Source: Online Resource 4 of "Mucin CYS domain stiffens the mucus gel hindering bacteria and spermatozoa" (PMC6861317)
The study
The authors add a recombinant protein, rCYSx12 (12 consecutive copies of the CYS domain found in gel-forming mucins), to mucus by having cells or transgenic mice secrete it, and test what this does to the physical properties of the mucus using beads and motile cells.

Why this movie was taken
It compares live bacteria in sterile mucus overlying cultured human HT29-MTX cells, which secrete mainly the mucin MUC5AC. Left panel: mucus from unmodified HT29-MTX cells. Right panel: mucus from HT29-MTX-rCYSx12 cells, stably transfected to secrete rCYSx12. The green objects are fluorescent Pseudomonas aeruginosa (strain PAO1), added in suspension to the cultures; the mucus and the cells beneath are not labelled. Videomicroscopy on an inverted microscope with a x40 objective, 4 frames per second for 60 s; a clock in seconds is printed at top left. No scale bar is shown.

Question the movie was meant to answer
How do the bacteria move in each of the two mucus samples, and does their movement differ between them?

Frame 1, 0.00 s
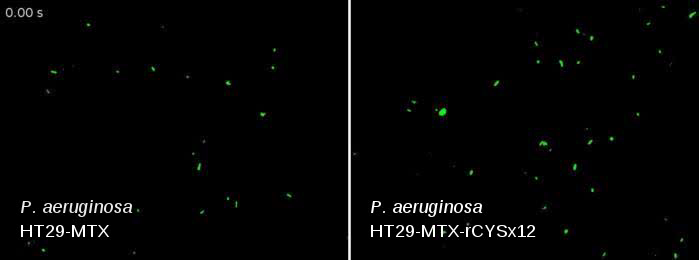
Pseudomonas aeruginosa PAO1 cells sit in a hydrated gel secreted by the HT29-MTX cells beneath, and the bacteria are the only labelled part, so their movement has to report on a mucus we cannot see. The gel is mainly MUC5AC, whose long, glycosylated chains link end to end through disulfide bonds and entangle into a mesh. Between the glycosylated stretches lie small, hydrophobic CYS domains, which other work suggests associate reversibly and add weak cross-links. A secreted protein with twelve of them could bridge several mucins and tighten the mesh. PAO1 is a rod a few micrometres long that swims with a single polar flagellum, so mesh spacing and stiffness should decide whether it swims through, rattles in place or is held.

At time zero the bacteria in both samples are mostly dispersed as single short rods pointing in many directions, with no obvious common alignment. Fainter cells probably lie above or below the focal plane, as expected in a layer with depth. The rCYSx12 mucus has more bacteria in view and one large bright body, probably a small aggregate, but local density may only reflect how the suspension spread. One still cannot separate swimming from trapped cells, so neither mucus can yet be called more restrictive.

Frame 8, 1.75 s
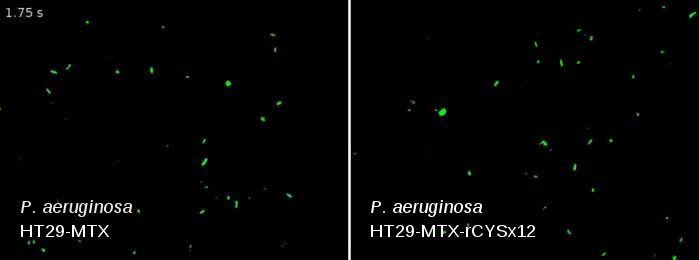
In the unmodified mucus a minority of bacteria are actively moving while most hold their places, so this gel lets at least some PAO1 cells travel. Near the upper right, one cell curves past an almost stationary neighbour, covering about one body length per quarter second. Its sustained, turning path suggests flagellar swimming, since diffusion would jitter and bulk flow would carry the neighbour too. A rod near the centre advances only about a body length while tilting, perhaps pushing slowly through the mesh or pivoting on a tether.

In the rCYSx12 mucus most bacteria and the large body keep position and orientation, which fits a tighter mesh, although surface attachment could look the same and two seconds is short. At least one cell near the middle of the field is not held: a rod shifts more than three body lengths in half a second, then shows up again near a faint, fixed cell, if these are the same rod. A jump that size is too fast for a cell of this size to diffuse, so the flagellum is probably working there. Unmodified-mucus cells that appear after the brief dimming of that sample cannot be counted as arrivals, because brightness or focus changed.

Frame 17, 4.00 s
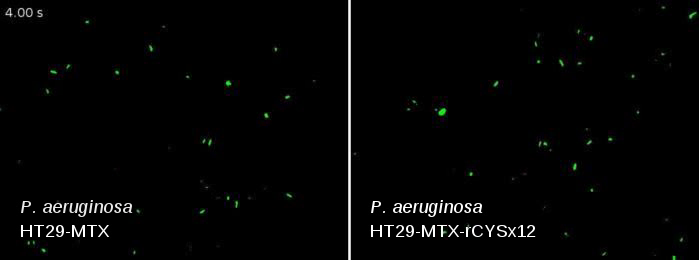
In the unmodified mucus, PAO1 cells are moving in at least two ways: slow, steady creeping and sudden departure after a hold. The rod near the centre keeps advancing, about two to three body lengths in just over two seconds, and draws alongside a cell that stays put. This favours slow translocation over the pivoting on a tether I raised earlier. A rod in the upper part of the field holds still until about 3 s, then covers a few body lengths within a second, probably freeing itself from the mesh or restarting its flagellum. The earlier curving swimmer leaves its neighbour and is lost by 3 s, perhaps out of focus. Two cells to the right creep in roughly the same direction, so local gel drift could contribute, but still neighbours rule out bulk flow.

In the rCYSx12 mucus most bright cells remain anchored, some only rocking or tilting in place. The darting rod near the middle goes on shuttling in and out of focus around its faint, fixed neighbour, moving away more than two body lengths in half a second and then returning part of the way. All its sightings since the start fit in a patch four to five lengths wide. If this is one cell, it looks like a motile bacterium swimming within a pocket of the gel, so its confinement is mechanical rather than a loss of motility, although reversals without any barrier would look similar.

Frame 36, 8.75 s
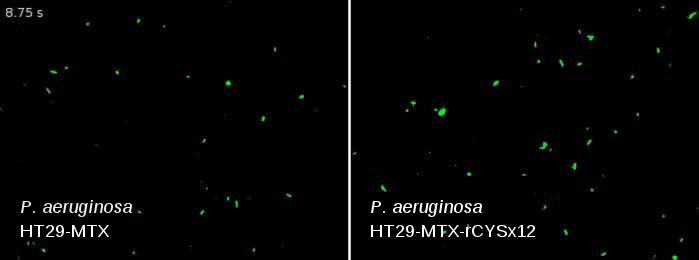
Self-propelled PAO1 cells keep threading through the unmodified gel, stopping and turning on the way. The central creeping rod passes its held neighbour, then fades over three to four body lengths, probably climbing or sinking out of focus. The cell that broke free near the top runs a few body lengths, slows, then heads off sideways, perhaps because the mesh deflected it or its flagellum reversed. Of the two creepers on the right, one pivots before advancing about two body lengths while the other edges the opposite way, which weakens the gel drift I suggested earlier.

In the rCYSx12 mucus most cells still hold position; several rock or shuttle about a body length and return, as confined cells would. Confinement is incomplete: one rod creeps one to two lengths over the interval, and a newcomer at the left edge seems to cover several lengths in under a second, if it is the same cell. At least some bacteria here therefore probably remain motile, so the difference looks like one of degree.

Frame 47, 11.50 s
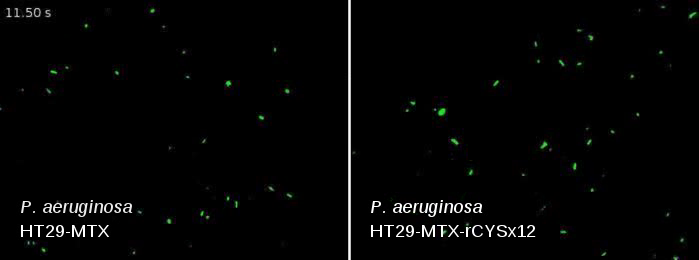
One PAO1 cell is clearly swimming through at least part of the rCYSx12 mucus, so hindrance there is uneven rather than a uniform block. The rod that came in at the left edge crosses the lower left, partly hidden behind the printed label, then curves back inward. It passes a held cell between 10.5 and 11 s and heads toward the large body. It covers about two body lengths per quarter second, then slows sharply after 11.25 s. The held cell only tilts, so flow did not carry the swimmer. This argues against added rCYSx12 having abolished motility. The swimmer may be using a looser pocket or a fluid layer over the gel, while most other cells stay put or rock.

In the unmodified mucus, holding and release continue. The cell near the top barely moves until about 10 s, then advances about two body lengths, and a rod paused at the bottom edge disappears soon after 10 s. One right-hand creeper covers about two lengths but slows, perhaps meeting denser mesh. More cells still travel here.

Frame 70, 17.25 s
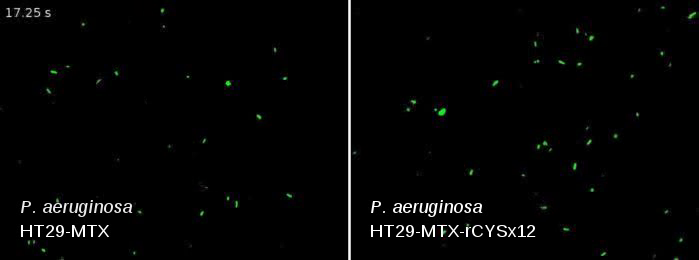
Flagellar swimming in the rCYSx12 mucus is sustained over many body lengths, but essentially in one cell. Having slowed below the large body, the rod turns, speeds up again, runs beneath a held pair and is last seen near the left of the field at 13.50 s. Since it came in at about 8 s it has covered a continuous arc of at least thirty body lengths, averaging about seven per second. A second rod shows beside the large body at 12.25–12.75 s and another farther above from 13.50 s, but neither can be followed along a run. The pair and the large body stay fixed, again arguing against flow and for a locally permissive path. Elsewhere most cells hold; two touching cells come apart over about a second near 16–17 s, perhaps daughters separating or neighbours pivoting.

In the unmodified mucus, a rod comes into view beside a held cell on the right and runs diagonally out to the lower right corner, covering about six lengths per second while that cell stays put. The right-hand creeper and the cell at the top instead advance only one to two lengths over the whole interval. Fast and slow movers thus coexist, as expected in a patchy mesh.

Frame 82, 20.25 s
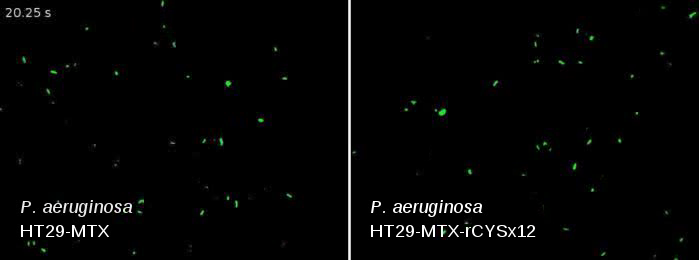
PAO1 cells in the unmodified mucus keep swimming and reorienting, and new ones keep coming into view, so motility here reaches beyond the few cells followed so far. By 18.75 s a bright rod appears near the central field, probably from another depth or by a fast run. It slows, swings round by 19.75 s, then moves off on a new heading, about a body length in half a second, beside a rod that never shifts. Pausing and turning fits the flagellar reversals known in this species, though a mesh strand could also have deflected it. Near the top, another cell leaves a held neighbour and advances steadily, while the right-hand rod turns with little progress.

In the rCYSx12 mucus, no long run is evident. One right-hand rod creeps about a body length over three seconds, and a lower rod swings on the spot, dims and is lost, probably tilting out of focus. Most others hold, consistent with local confinement interrupted by only occasional travel.

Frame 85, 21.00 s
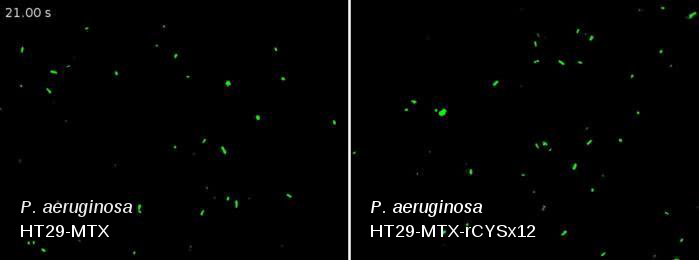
PAO1 cells in the unmodified mucus keep swimming in short, uneven advances. The central rod that turned before 20.25 s holds its new heading and moves on about a body length, still leaving its motionless neighbour behind, so the turn was a genuine reorientation rather than a pivot on a tether. Near the top, another rod covers about a body length in the first quarter second, dims, then brightens again as it slows. It was probably tilting or changing depth as it met more resistance. A left-hand rod also creeps forward, and one appears at the right edge by 21.00 s, too late to show whether it swam in.

In the rCYSx12 mucus, nearly every bright cell holds its place. One lower rod tilts and brightens while shifting less than a body length, and a faint cell appears nearby, probably nearing focus. This fits continued confinement, but under a second is too short to exclude pauses in motile cells.

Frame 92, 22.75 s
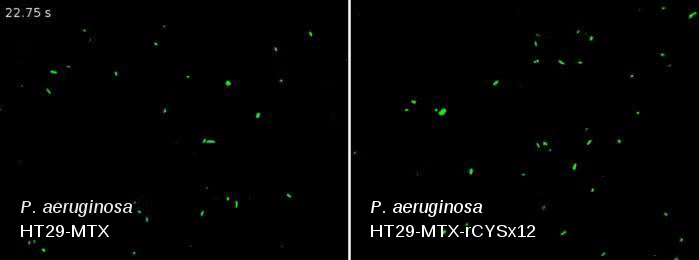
PAO1 cells in the unmodified mucus are changing course as well as swimming, so they can return to ground they have just left. The central rod pauses, swings from steep to nearly crosswise by 22.00 s, then heads back and ends almost touching its held neighbour, so the heading I described at 21.00 s was brief. Lower down, a rod slides one way past a held cell until about 21.50 s, then goes back past it within roughly a second. That fits the run-and-reverse swimming known in this species, although rebound from mesh strands is possible. The upper rod instead runs steadily for several body lengths. Because the held cells stay put beside these opposed movements, bulk flow cannot explain them.

In the rCYSx12 mucus, bright cells only tilt, flicker or shift by a fraction of a body length, and none clearly travels. Swimming seen there earlier makes mechanical confinement more likely than general loss of motility, but surface attachment remains possible.

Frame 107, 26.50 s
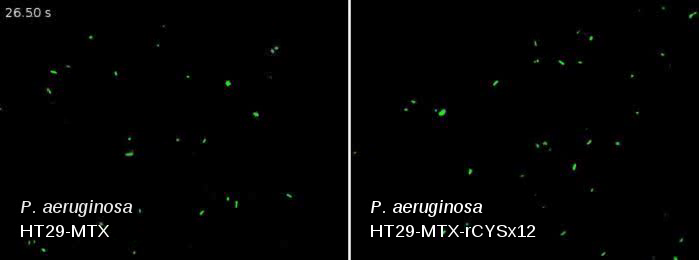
PAO1 cells in the unmodified mucus now make long continuous runs, so parts of this gel stay passable over many body lengths. The central rod skims past its held neighbour and travels about ten lengths in just over three seconds, slowing and then speeding up before it stops near 26 s, perhaps against denser mesh. A second swimmer follows a shallower diagonal, slows, and ends beside it. Their courses converge, but a rod near the upper right runs one way until about 25.25 s, then doubles back to a held cell. This fits flagellar reversal better than flow. Another rod pivots with almost no advance, so local hold remains.

In the rCYSx12 mucus, almost every bright cell keeps its place through these same seconds, with only small tilts. A few faint cells appear or fade, probably changing depth, but none can be followed along a run. Travel there thus remains rare, consistent with tighter confinement, although non-swimming or attached cells would look similar.

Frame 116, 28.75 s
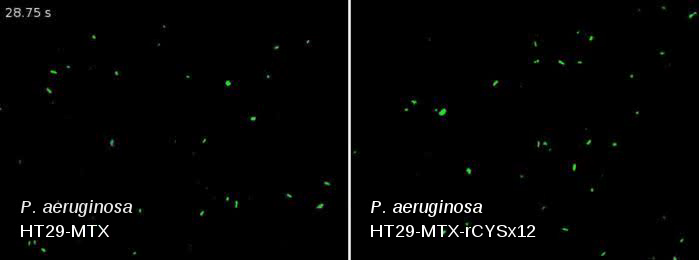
PAO1 cells in the unmodified mucus switch from resting to swimming within fractions of a second, so a halt there need not mean lasting capture. The two swimmers that had come together near the centre touch or overlap by 27.00 s; a quarter second later a rod lies one to two body lengths to one side. It then mostly stays put, rotating and dimming, probably as it tips out of focus. Since at least one rod leaves, the dense mesh I suggested at their stopping point was not a firm barrier. The upper-right rod departs its held neighbour at about a body length per quarter second, then slows and turns after 28.00 s. Two rods come into view near the right edge, heading inward against that rod's outward run, so shared flow is unlikely.

In the rCYSx12 mucus, cells rotate more than they travel. A lower rod swings from diagonal to nearly crosswise by 28.50 s with little displacement, and a right-hand cell shifts about half a length. Such pivoting fits a tight pocket or a tethered pole; these frames cannot distinguish them.

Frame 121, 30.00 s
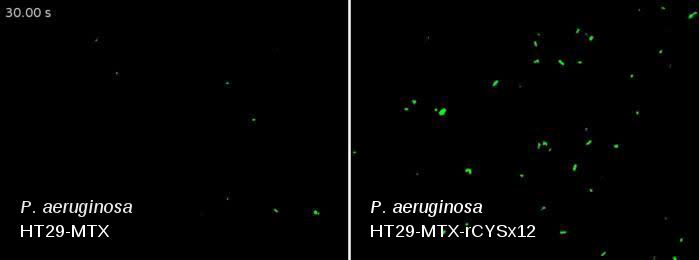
PAO1 cells in the unmodified mucus keep arriving and swimming on independent courses, so the gel there still yields to flagellar thrust. A rod enters at the bottom edge at 29.00 s and appears to run inward for several body lengths by 29.75 s, speeding up as if it had reached looser mesh. Another comes into view between held cells at 29.50 s and heads diagonally the other way, at one to two lengths per quarter second. Of the two right-hand rods noted earlier, one continues inward unevenly; the other advances about two lengths, then turns back and slows, consistent with a reversal. The central pivoting rod fades in place. At 30.00 s held and mobile cells dim together in this sample, so their loss reflects focus or illumination, not departure.

In the rCYSx12 mucus, bright cells tilt or shift by less than a length and none clearly runs, so confinement or attachment still dominates.

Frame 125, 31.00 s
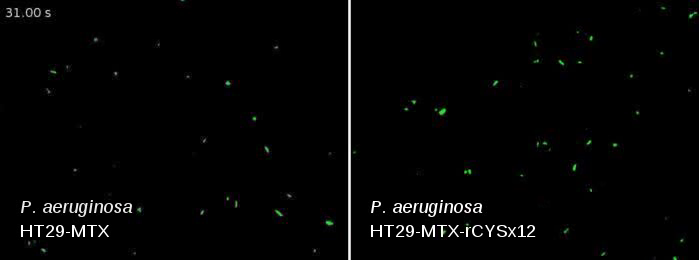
PAO1 cells in the unmodified mucus combine held and mobile states within the same second. As the sample brightens again, many cells show at places they had not left, such as the fixed ones at upper left. This supports my reading that the dimming at 30.00 s was optical, and means cells coming into view now cannot be counted as arrivals. Real swimming is still clear: a rod seen by 30.50 s right of centre heads steadily toward a held cell at a little over one length per quarter second. Near the lower right edge, another cell, or a touching pair, barely moves until 30.25 s, advances one to two lengths while turning crosswise, then nearly halts by 30.75 s, as a brief release into a looser pocket or a short flagellar burst would produce.

In the rCYSx12 mucus, one lower rod pivots from crosswise to diagonal with less than a length of displacement, and nearly all others hold, so tight confinement or polar attachment still fits.

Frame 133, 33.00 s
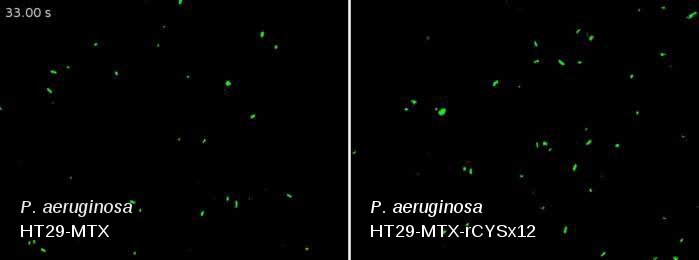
PAO1 cells in the unmodified mucus show that this gel can offer an almost unobstructed path. The rod right of centre reaches the held cell, passes it between 31.25 and 31.75 s, and keeps going toward the top, covering well over ten body lengths in two seconds at a nearly even one and a half to two lengths per quarter second. That is only slightly faster than the one long swimmer in the rCYSx12 mucus averaged earlier, so the samples may differ less in how fast a free cell swims than in how many are free. Such steady progress suggests uninterrupted flagellar thrust through loose mesh or a fluid channel. The passed cell stays put but rotates, perhaps nudged by the swimmer's wake or by its own motor. The lower-right cell that had nearly halted moves on and leaves the field after 31.25 s, so that stop was temporary. Another rod, lower left, creeps two to three lengths.

In the rCYSx12 mucus, two touching cells separate by less than a length and a lower rod tilts upright, while faint cells come and go without a traceable run. Local rotation still dominates, so confinement or attachment remains likely.

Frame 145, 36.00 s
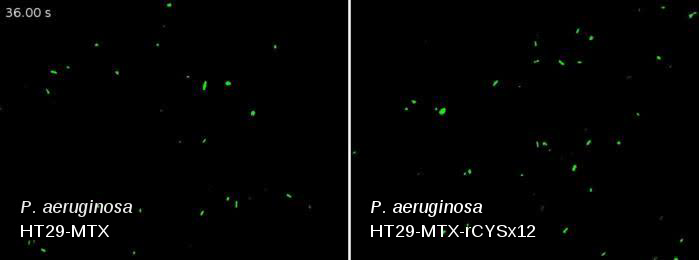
PAO1 cells in the unmodified mucus still find passable paths as they change depth. The fast rod seen leaving toward the top is gone by 33.50 s. From 34.00 s a dim rod, perhaps the same one returning, runs inward from the top edge at roughly two to three body lengths per half second, brightens as it nears focus, and slows to about one length per half second as it passes between two held cells. That could be denser mesh or weaker thrust. Another rod near the right edge at 35.50 s appears several lengths inward but dimmer at 36.00 s, if it is the same cell. The held cell right of centre keeps rotating in place long after the swimmer has passed, so its own motor or thermal motion explains this better than the wake I suggested.

In the rCYSx12 mucus, bright cells mostly hold; one at upper right creeps about a length over three seconds, and others dim without a traceable run. Confinement or attachment still dominates.

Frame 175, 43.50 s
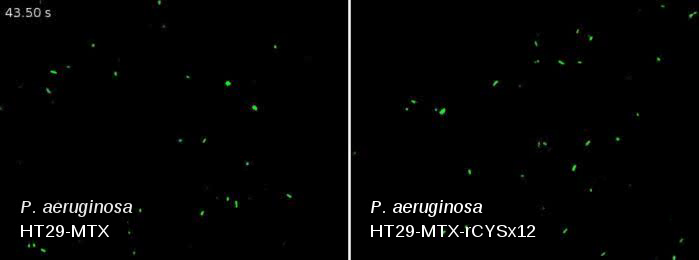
PAO1 cells in the unmodified mucus slow down without being permanently held. The rod that came in from the top covers about four body lengths by 37.25 s, then only one or two more, and by 39.75 s it has almost stopped, nearly touching a held cell. It is gone by 40.25 s while that cell remains, and a rod, probably the same one, shows up three to five lengths beyond at 40.50–40.75 s, then about two lengths from the held cell at 41.25 s before it is lost. It therefore probably slipped past and doubled back while changing depth. Its gradual braking fits denser mesh, weaker thrust or drag from the neighbour. What seems to be a second rod creeps inward at one to two lengths per second from 38.50 s, slows and turns downward by 43.50 s, perhaps steered by the mesh. The held cell right of centre keeps rotating, shifting less than a length.

In the rCYSx12 mucus, bright cells and the large body keep their places. A faint companion edges about half a length from its neighbour, then vanishes. Confinement or attachment still dominates, although a very brief run could be missed.

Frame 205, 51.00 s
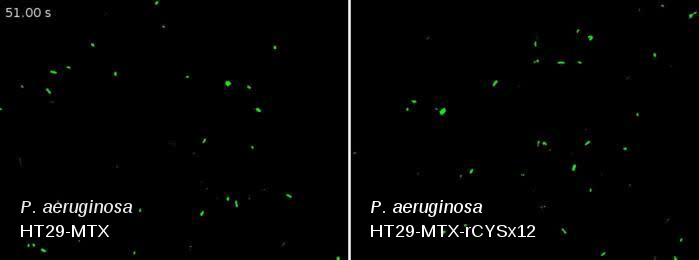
One PAO1 cell in the unmodified mucus probably makes a slow turning loop through both depth and plane, so the gel still allows changes of course. The rod that was turning downward travels about two to three body lengths by 44.75 s, slows and dims near 46 s, then heads back upward at roughly two lengths per second or less. It brightens by 48.50 s and slows again, if these are all the same cell. Flagellar reversal or deflection by the mesh would both fit. Another rod appears by 46.00 s beside a bright held cell and stays there, whereas a cell left of centre fades in place, probably tilting or changing depth. A far faster rod dips in from the top edge near the upper left and swings back out between about 43.75 and 45.25 s, one to two lengths per quarter second along a smooth arc, while a held cell below it stays put.

In the rCYSx12 mucus, a right-hand rod creeps steadily one to two lengths in 7.5 s, while its neighbours stay put. Below, a rod turns crosswise, then to the opposite diagonal, with little displacement. Movement there is thus slow or rotational, consistent with strong but incomplete confinement.

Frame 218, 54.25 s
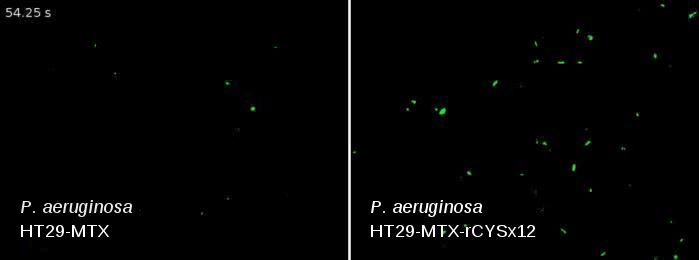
PAO1 cells in the unmodified mucus still swim with pauses and turns, as expected if thrust meets uneven resistance. A rod right of centre moves upward about two lengths by 52.00 s, curves sideways and slows near 53 s, then speeds up to about two lengths per second. Two neighbours above it creep up to a length the same way while one turns upright, so slight local gel drift may contribute. The swimmer goes several times farther, though, and a nearby held rod stays put. A bright, long rod seen at the lower right edge at 52.00 s and farther along the bottom edge at 52.50 s fits a fast passage, if it is one cell. Held and mobile cells dim together by 54.25 s in this sample, again optical rather than departure.

In the rCYSx12 mucus, a lower rod swings through upright to the opposite diagonal with about half a length of displacement, and a right-hand cell turns and dims in place. Most others hold, so rotation remains freer than travel, consistent with confinement or polar attachment.

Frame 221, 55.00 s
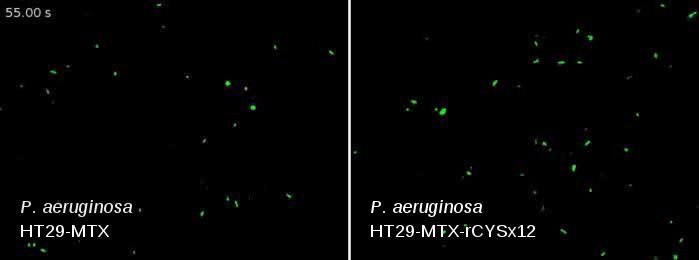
PAO1 cells in the unmodified mucus still include swimmers among held cells. As the sample brightens at 54.50 s, many reappear at places they then keep, confirming that the dimming was optical; none can be counted as an arrival. Near the upper right edge, one rod advances about a body length per quarter second, outward and slightly downward, while its nearest neighbour stays put, so flagellar thrust explains this better than gel drift. The dimming prevents me from linking it to the earlier curving swimmer. Below the bright pair right of centre, another cell creeps under a body length toward them and sharpens, probably approaching focus, while the pair itself barely shifts. This gives no further support to the local drift I suggested.

In the rCYSx12 mucus, a right-hand cell brightens again and shifts about half a length, so its earlier dimming was probably tilt or depth change rather than escape. Most others hold, consistent with confinement or attachment, though under a second cannot exclude pauses.

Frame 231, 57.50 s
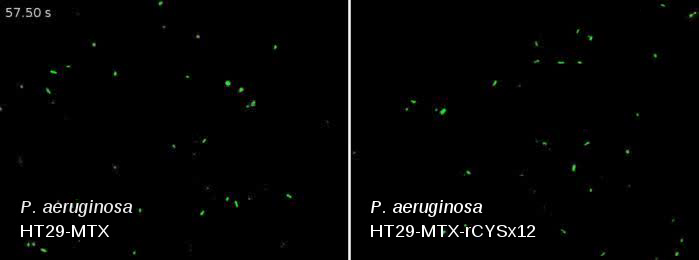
PAO1 cells in the unmodified mucus still travel at very different speeds at the same time, as expected if flagellar thrust meets uneven resistance. The rod near the upper right edge keeps its outward course and leaves the field just after 55.75 s. The creeping cell below the bright pair advances about three body lengths, mostly early, then slows and ends almost touching a nearly stationary cell; denser mesh, weaker thrust or drag from the neighbour could brake it. A small cell above edges about a length in a different direction, further weakening shared gel drift. A faint cell farther right moves outward between 57.00 and 57.50 s, probably swimming out of focus, whereas one left of centre brightens in place, so it probably only changed depth or tilt.

In the rCYSx12 mucus, the large body and bright cells hold, and a right-hand cell shifts about half a length at most. The faint cells that come and go leave no traceable run, so confinement or attachment still fits.

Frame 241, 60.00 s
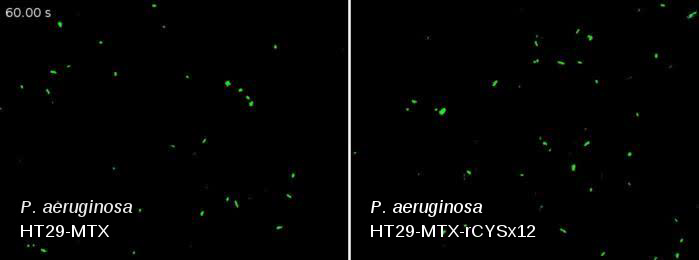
Flagellar swimming in the unmodified mucus continues to the end, so PAO1 cells have not simply become trapped over the minute. A rod enters at the upper right edge by 58.00 s and bends inward, then downward, covering roughly fifteen body lengths in two seconds. It dims and slows after 59.25 s, then brightens above a held rod, probably changing depth as resistance rises or thrust falls. A second rod appears beneath two held cells and curves from downward to sideways at about a length per quarter second. Smooth arcs among fixed neighbours fit self-propulsion better than flow. The cells almost touching at 57.50 s now lie slightly apart, so that contact was not firm capture.

In the rCYSx12 mucus, nearly all cells and the large body hold, and faint newcomers leave no traceable run. Across the movie, travel there is rarer, though not absent, consistent with a tighter mesh. Without direct mesh measurements, these two fields cannot exclude attachment or differing motility.

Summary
PAO1 cells push with a polar flagellum against an unseen, mainly MUC5AC gel, so their paths report how readily it yields. In unmodified mucus, held and swimming cells coexist throughout. Some creep, pause and turn (1.75–20.25 s), one doubles back past a held cell (21.00–22.75 s), and others make long runs: about ten body lengths at 22.75–26.50 s, over ten at 31.00–33.00 s and roughly fifteen at 58.00–60.00 s. Motionless neighbours rule out bulk flow as the cause, and halted cells often restart, so stopping there need not mean capture. Many other cells keep their places from 17.25 to 60.00 s.

In rCYSx12 mucus, most bright cells and the large body occupy nearly the same places at 0.00 and 60.00 s, tilting or pivoting. What appears to be one rod darts within a small patch at 0–5 s, one right-hand cell creeps about three lengths over the minute, and one cell swims a continuous arc of at least thirty lengths at 8.0–13.5 s, about seven per second. CYS domains, thought to associate noncovalently (PMC4431476), could bridge mucins and tighten the mesh, which would explain the contrast, but the movie cannot show the mesh.

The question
PAO1 movement differs between these two samples. In unmodified mucus a minority of cells swim repeatedly, with runs, pauses and reversals; in rCYSx12 mucus nearly all hold position and rotate, with rare travel. Among cells that could be followed for a second, nearly a fifth of positions shifted by more than about a body length in unmodified mucus, against under one in a hundred with rCYSx12; the fastest cells partly escape such a count in both. The contrast lies in how many cells travel rather than clearly in speed: the one long rCYSx12 swimmer was nearly as fast as the 31.00–33.00 s runner. The movie answers clearly for these two fields, but only partly for the mucus types. The contrast is best seen at 22.75–26.50, 31.00–33.00 and 58.00–60.00 s, and in the fixed positions of the rCYSx12 cells at 0.00, 17.25, 28.75, 43.50 and 60.00 s. The swimmer at 8.0–13.5 s shows that hindrance is incomplete. In a companion movie, inert 1 µm beads moved five to six times less per second in transgenic than in wild-type mouse mucus, which supports a physical hold, though in another mucus. One field per condition, focus changes and untracked faint cells leave surface attachment, uneven gel and differing motility as alternatives.

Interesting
1. PAO1 cells in rCYSx12 mucus rotate more freely than they travel (26.50–28.75 and 51.00–54.25 s). They may sit in tight pockets or be tethered at one pole. In soft agar, trapped cells of this species keep reorienting while the flagellum swings between neighbouring pores, which helps them escape (PMC13188907). The pivoting is clear; its cause is not. Three-dimensional tracking of wild-type, flagellum-less and pilus-less strains, plus inert rods, could separate these.

2. One cell in rCYSx12 mucus swims freely past held neighbours and near the large body (8.0–13.5 s), while another seems to dart only within a patch four to five lengths wide (0–5 s). A looser pocket or fluid layer may let the first pass and a closed pocket may cage the second. I am confident of the long run, less so that the darting is one cell. Tracking bacteria and nearby beads together in fluorescently labelled mucus could map local mesh and mobility.

3. Swimmers in unmodified mucus slow or stop beside held cells (36.00–39.75 and 55.00–57.50 s), although the first then probably moves past, and several cells lie close together at 60.00 s. Dense mesh might hold both, or cells might stick briefly, an early step toward aggregation. My confidence is low, since chance could explain it. Comparing contact times with randomised tracks, and with adhesion mutants, would test it.

